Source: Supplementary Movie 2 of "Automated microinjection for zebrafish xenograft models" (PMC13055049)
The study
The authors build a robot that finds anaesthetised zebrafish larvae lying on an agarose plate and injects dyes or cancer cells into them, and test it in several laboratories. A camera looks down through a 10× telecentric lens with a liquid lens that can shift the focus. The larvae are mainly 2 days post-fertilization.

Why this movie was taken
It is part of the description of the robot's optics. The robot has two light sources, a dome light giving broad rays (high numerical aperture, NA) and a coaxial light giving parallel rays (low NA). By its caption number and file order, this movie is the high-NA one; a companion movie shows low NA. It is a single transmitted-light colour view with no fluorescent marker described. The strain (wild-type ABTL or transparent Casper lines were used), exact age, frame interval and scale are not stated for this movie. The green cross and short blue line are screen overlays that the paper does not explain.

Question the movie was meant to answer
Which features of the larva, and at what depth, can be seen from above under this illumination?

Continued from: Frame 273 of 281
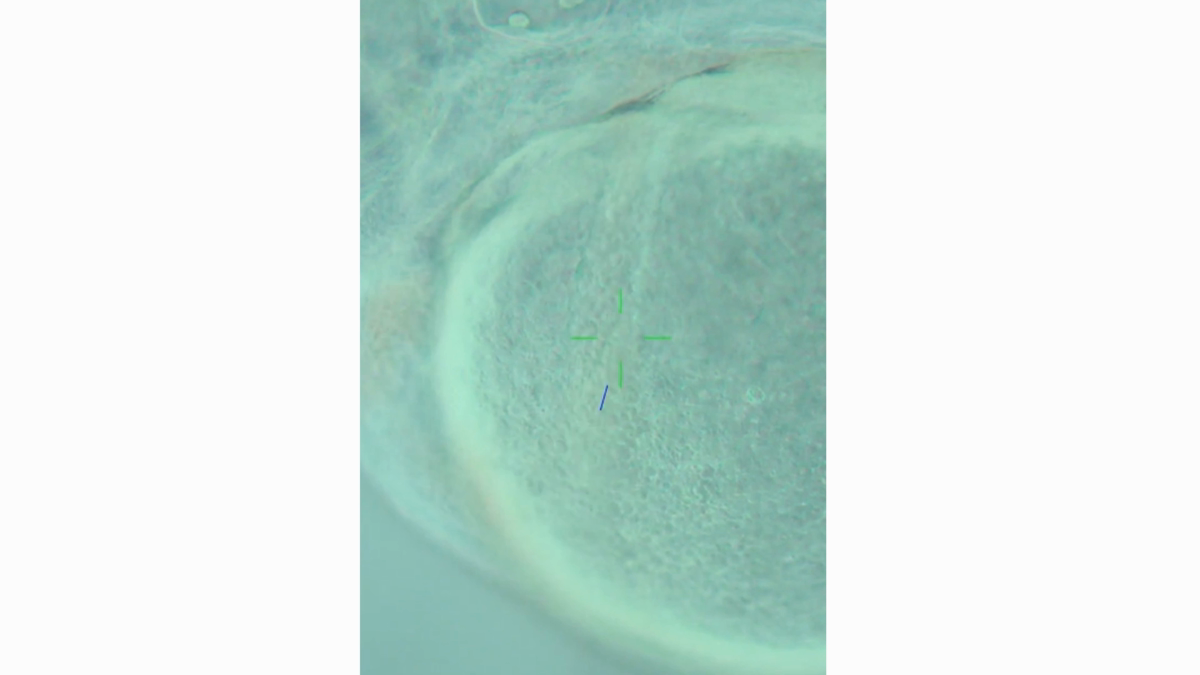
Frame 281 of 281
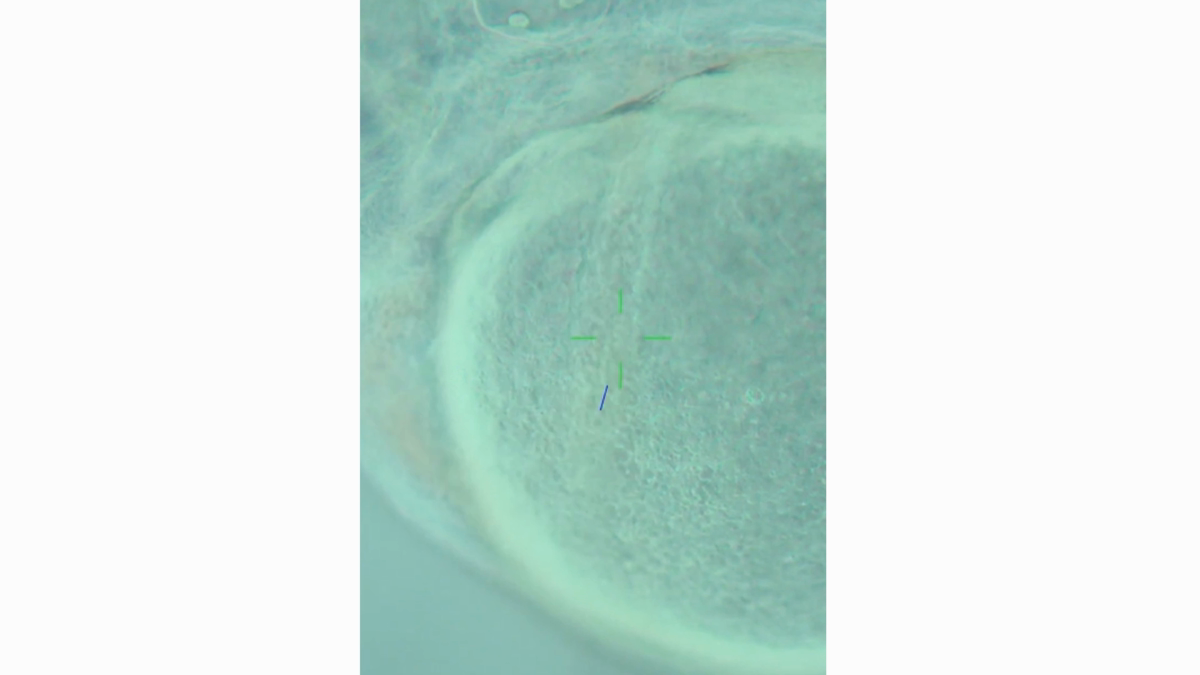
The heart starts another beat, and the movie ends with the presumed atrium filling as the ventricle empties. Blood tint leaves the band along the yolk's lower front margin and collects just ahead of it in the lower chamber, while the compact upper patch becomes diffuse and speckled. Most of the transfer happens within the last four or five frames, and the pale point on the yolk margin becomes distinct again with it, as in earlier beats. The lower chamber is not yet at its fullest when the movie stops.

The vein shares this rhythm, with a delay. As the atrium begins to fill, red cells are still moving ventrally at about their slowest. In earlier beats they sped up, by roughly a quarter, only as the atrium became full and the ventricle emptied. Venous blood may be drawn along by the falling pressure around the emptying ventricle, or be pushed by the arterial pulse arriving through the body; the movie cannot separate these.

The yolk surface beside the inflow tract is again sliding toward it, while the otolith stays put. The larva remains immobile, its circulation working to the end.

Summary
The larva lies still while its heart moves blood from the yolk surface forward. Haemoglobin tint repeatedly leaves a band along the yolk's lower front margin, fills a lower chamber (probably the atrium), crosses the gap between the chambers, then appears in an upper chamber (probably the ventricle) as the lower one clears. The upper chamber is filled in frames 1, 81 and 219; by frame 281 its blood has become more diffuse. About ten beats pass, each about 27 frames long, without arrest or clear slowing. The lower chamber fills over about a third of a beat and clears in about four frames; the upper one refills as fast and empties gradually. Without a true frame interval, and with many camera images shown for two or more frames, this gives no heart rate.

Over the yolk, red cells run ventrally toward the heart between the nearly fixed edges of a vessel that is probably the common cardinal vein, about 0.4 of its width per new camera image. The flow pulses but is not seen to reverse. The otolith stays put, so anaesthesia is suppressing movement without stopping circulation. Only the yolk surface near the inflow tract shifts visibly, once per beat. Chamber names are inferred from the order of filling, because walls and valves are not seen.

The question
The movie answers this partly. Structures at or near the yolk surface show best: the vein's pale edges and cell-like grains, probably red cells, are visible in frames 81 and 219, along with fine surface texture. The heart, in front of the yolk, appears mainly as shifting haemoglobin tint (frames 1, 219 and 281), and its walls cannot be traced. The yolk margin and the probable ear with its otolith are recognisable throughout, but the yolk's interior is not resolved. Depth is only inferred from sharpness: no focus scan or scale is evident, and motion also blurs blood. In the low-NA companion, a larva in a very similar pose shows the ear with two otoliths, the eye and the pericardial outline with much stronger contrast, but the vein's edges hardly show in still frames. This agrees with the caption's surface versus deep contrast. It is not certain to be the same larva or focus, so illumination alone is not isolated.

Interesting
1. The inflow band returns when the lower chamber clears and deepens for several frames while that chamber is empty. Atrial contraction could hold up venous blood or push some back through immature valves. The timing is fairly certain; reflux is a guess, and flow in the vein over the yolk stays forward at that phase. High-speed imaging of labelled red cells and endocardium at the inlet would show direction.

2. Red cells in the vein move about a quarter faster when the presumed atrium is full than when it begins to fill, in nearly every beat. The emptying ventricle may draw blood in, or the arterial pulse may arrive through the body. The timing is fairly certain and the cause is not. It could affect how injected cells are carried. Imaging the vein, heart and dorsal aorta together at a known frame rate would test it.

3. Fine outlines on the lower front of the yolk slide toward the inflow tract as the lower chamber fills and return as it clears, by up to about a tenth of the vein's width; they look fixed in frames 81 and 219 because both fall at the same phase. The heart probably tugs on the skin or yolk surface, although refraction through moving tissue could add to it. They may be skin cells, yolk syncytial structures or yolk granules. Membrane reporters with a fast confocal depth series would show which layer moves.

